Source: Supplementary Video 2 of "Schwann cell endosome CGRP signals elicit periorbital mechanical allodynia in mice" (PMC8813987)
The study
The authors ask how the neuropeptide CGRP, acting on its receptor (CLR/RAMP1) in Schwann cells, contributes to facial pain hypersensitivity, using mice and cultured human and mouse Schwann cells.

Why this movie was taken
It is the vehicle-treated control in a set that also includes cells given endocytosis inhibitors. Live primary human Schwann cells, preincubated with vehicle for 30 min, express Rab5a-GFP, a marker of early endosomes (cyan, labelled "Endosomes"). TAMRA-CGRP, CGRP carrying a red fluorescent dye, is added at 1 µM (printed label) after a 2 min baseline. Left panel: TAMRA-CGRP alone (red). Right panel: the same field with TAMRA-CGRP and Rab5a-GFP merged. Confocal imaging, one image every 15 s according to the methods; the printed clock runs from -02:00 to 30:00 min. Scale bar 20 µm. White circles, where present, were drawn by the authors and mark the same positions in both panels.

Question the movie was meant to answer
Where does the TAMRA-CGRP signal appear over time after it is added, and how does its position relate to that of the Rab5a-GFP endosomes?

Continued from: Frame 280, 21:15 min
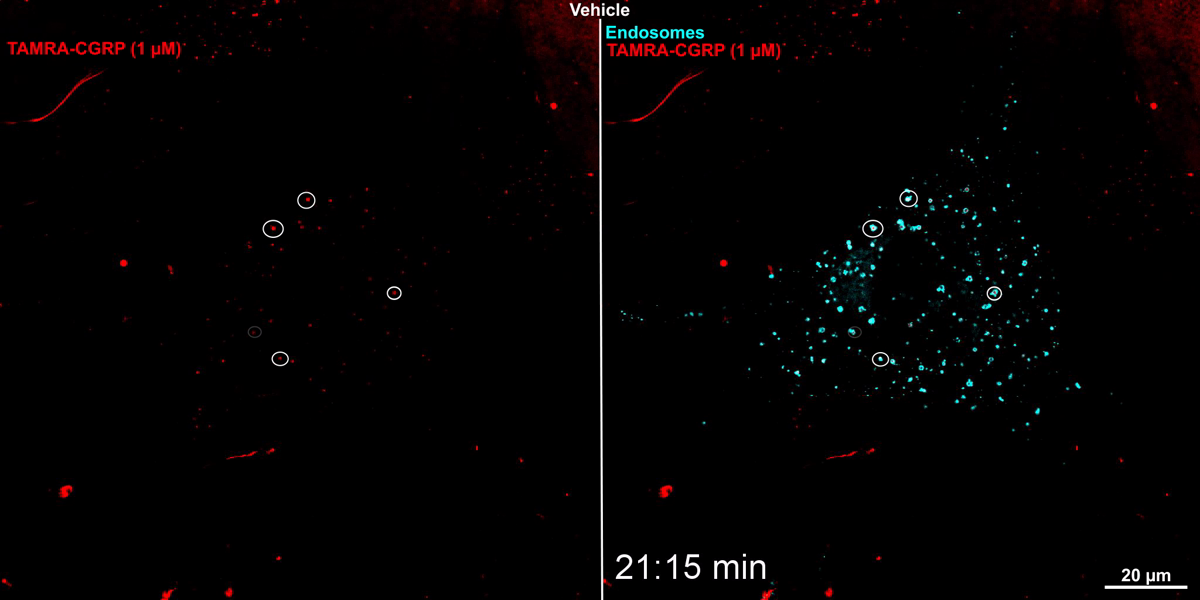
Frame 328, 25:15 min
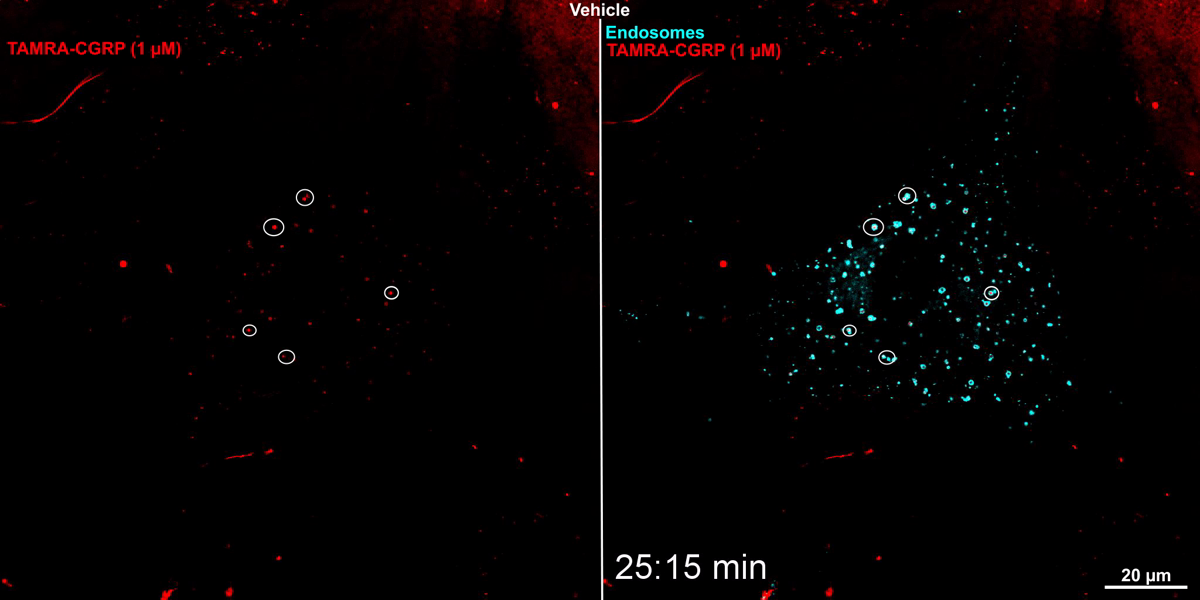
The Schwann cell is still accumulating TAMRA-CGRP, but the share of positive endosomes has levelled off just under half. Total peptide inside rises by about a fifth, so the cell now mainly adds cargo to compartments that already hold some. The endosome across the nucleus gains a little more inside its Rab5a ring while barely moving. The marked endosome on the perinuclear haze side is weakly positive until 24:30 and then roughly triples its peptide within about 30 s. A jump that fast suits fusion with a loaded vesicle better than gradual filling, although a compartment sliding over it or into focus would look the same. The ringed endosome inside the upper margin shows its peptide core again at 22:45–23:15, then flickers, which fits movement through the focal plane. The lower marked endosome moves about 1 µm and ends beside another Rab5a punctum, its peptide fluctuating without a clear loss.

The upper marked structure draws out into an elongated pair at about 22:00–24:00, with peptide concentrated at one end, before compacting again. The partners have therefore not mixed their contents, which suits reversible docking better than fusion. Medium signal at the upper right strengthens, so focus may exaggerate some gains. The large clump drifts and is gone by 22:30, so it was floating free.

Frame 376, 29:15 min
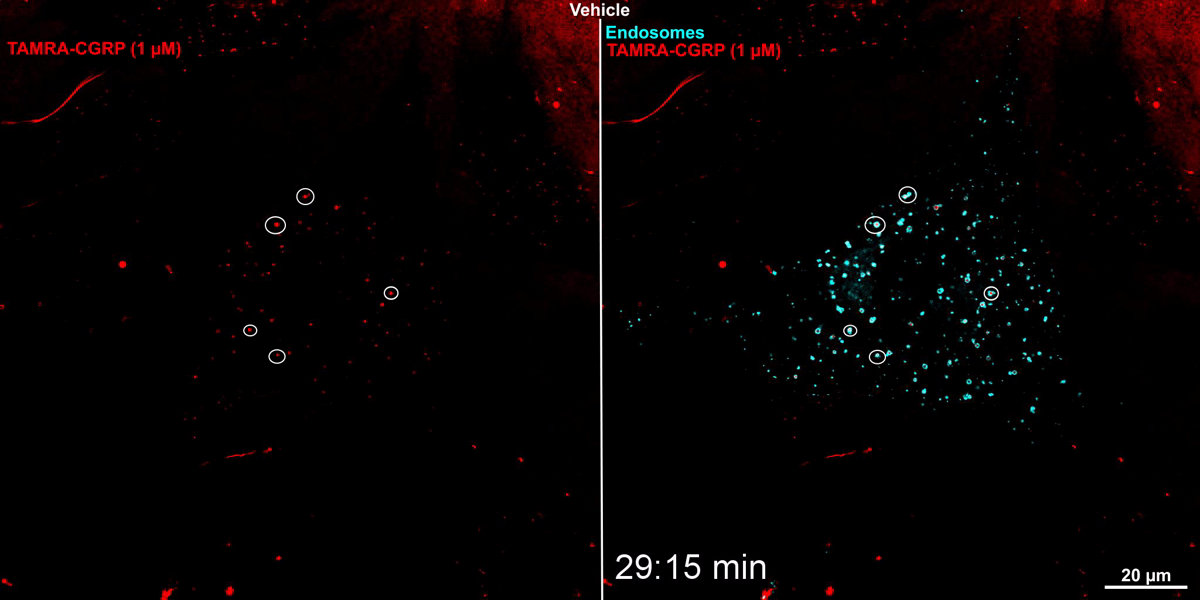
The Schwann cell keeps adding TAMRA-CGRP to its Rab5a endosomes near the end of the recording, chiefly by filling those already loaded. The clearest is the unmarked endosome inside the upper margin. From 25:30 its peptide core stays continuously visible and brightens, enclosed by a Rab5a ring that remains complete. The ring weakens by about a third from its peak at 25:30, but only to the level it had at 18:00–20:00, so there is no good evidence that it is exchanging Rab5 for Rab7, the step that marks maturation in other systems [PMC7239660]. This geometry is the best support here for luminal cargo. From about 28:45 a small Rab5a structure lies against its side, perhaps a docking endosome or a tubule.

The endosome across the nucleus, the large perinuclear one and the one on the haze side keep their peptide. The lowest marked endosome slides about 2 µm away from the punctum it had met and still carries peptide, so that contact was transient. The upper pair is elongated again, with peptide at one end, still unfused. Just over half of the Rab5a endosomes remain without clear peptide, and their overall layout holds: CGRP enters a moving network without obviously reorganising it.

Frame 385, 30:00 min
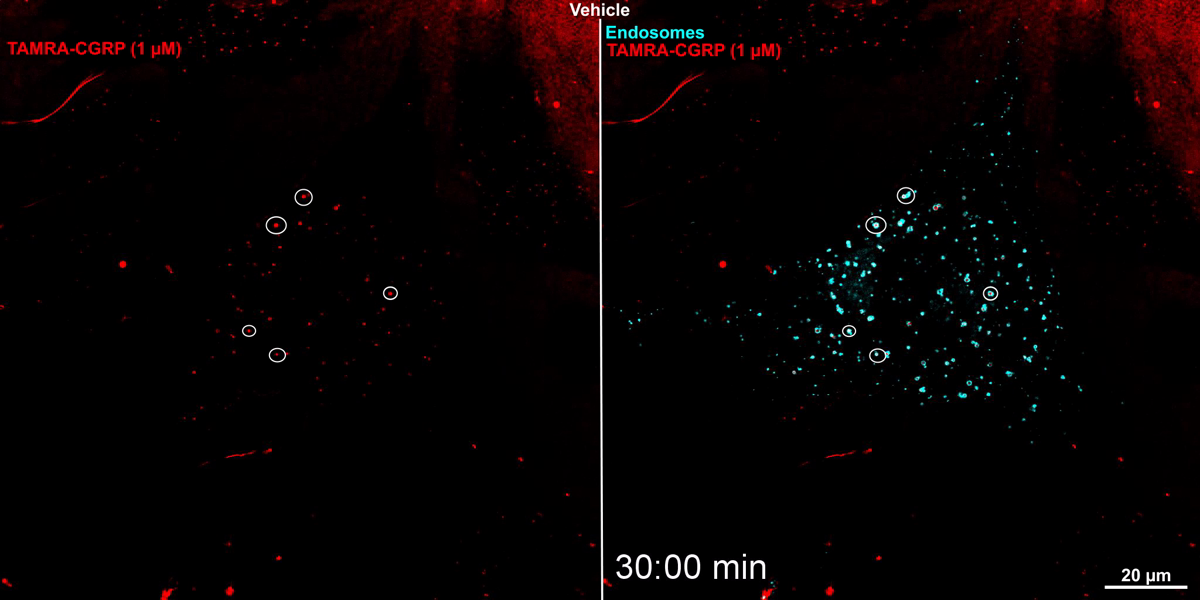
The Schwann cell ends the recording with TAMRA-CGRP retained in a little under half of its Rab5a endosomes; over these last 45 s its marked compartments barely move and keep their cargo. The endosome across the nucleus still shows peptide inside a Rab5a ring. The upper pair stays elongated, with peptide mainly toward one end, so its two parts have not visibly mixed their contents.

The small Rab5a structure beside the peptide-rich endosome near the upper margin is still there, and at 29:45 and 30:00 it shows a peptide spot of its own. Two loaded early endosomes may be docked, or peptide may be passing into a bud of the larger one; no membrane continuity is resolved. Rab5a remains on both, so the larger compartment has not visibly matured. More puncta show in the upper process, probably from focus.

Overall, peptide became detectable after about four to five minutes, already in Rab5a endosomes, and loaded pre-existing compartments unevenly. That fits receptor-mediated endocytosis, but demonstrating the route requires the inhibitor-treated cells, and dependence on CLR/RAMP1 needs receptor block or loss.

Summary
Human Schwann cells appear to take CGRP in by endocytosis and deliver it to early endosomes that already exist. Before peptide (-02:00), the Rab5a-GFP cell holds hundreds of endosomes making short moves and pauses. TAMRA-CGRP fills the medium by 00:15, but the cell excludes it and remains a dark silhouette at 02:00. Faint specks appear at 04:15–05:00, already on Rab5a endosomes, and reach about thirty by 10:00. The share of Rab5a endosomes with visible peptide climbs from about one in eight at 10:00 to nearly half by 21:15 and then levels off, while total peptide inside keeps rising to 30:00. A large endosome beside the nucleus loads by about 15:00 and keeps its peptide, another moves together with its cargo, and peptide lies inside Rab5a rings from about 16:15. The endosome network keeps its overall layout.

In other cells, CGRP-activated CLR/RAMP1 internalises as a complex, reaches Rab5a, Rab7 and Rab11 compartments and can signal from endosomes [PMC9001978]. The movie fits such uptake but does not measure signalling. The medium dims from the first minutes and partly returns; it also dims with Pitstop 2 or Dyngo-4a, so uptake is not its main cause.

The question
TAMRA-CGRP appears first in the medium (00:15), then as intracellular puncta from 04:15–05:00 that multiply through 10:00 and 21:15. About nine in ten of these puncta coincide with Rab5a, against about one in ten expected by chance, and peptide cores inside Rab5a rings (16:15–20:15 and 25:30–30:00) favour luminal cargo. The converse is partial: just over half of the Rab5a endosomes still lack visible peptide at 30:00, and about one punctum in ten lacks clear Rab5a.

The movie answers the question clearly: visible peptide enters and lies overwhelmingly in Rab5a endosomes. It answers amount and kinetics only partly, because this is one labelled cell in one plane, bright medium may hide early surface signal, and focus may drift. In the companion movies the Pitstop 2 cell shows essentially no such puncta and the Dyngo-4a cell only a few, which supports a clathrin- and dynamin-dependent route, although display settings may differ. Receptor dependence is not shown.

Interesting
1. Neighbouring endosomes load very unequally, and the positive share stops growing after about 21:15 while content does not. Some endosomes may receive more incoming vesicles, or belong to a distinct Rab5a class. I am fairly confident of the pattern, less of its cause. Volumetric tracking with co-applied transferrin and dextran would show whether the same endosomes collect all cargo.

2. Endosomes touch without obviously sharing cargo: the upper pair meets by about 20:15 yet keeps its peptide at one end to 30:00, whereas one marked endosome roughly triples its peptide in about 30 s near 24:45. Docking and fusion may be separate steps. Confidence is low, since overlap or focus could mimic both. Fast volumetric imaging with a photoactivatable lumen marker would test content mixing.

3. Unlabelled neighbours also gain peptide specks, from about 06:45, so uptake probably does not require Rab5a-GFP overexpression. I am moderately sure, because surface aggregates are possible. Washing off surface peptide with acid and counterstaining endogenous EEA1, with excess unlabelled CGRP or a RAMP1 antagonist as controls, would separate receptor uptake from adsorption.

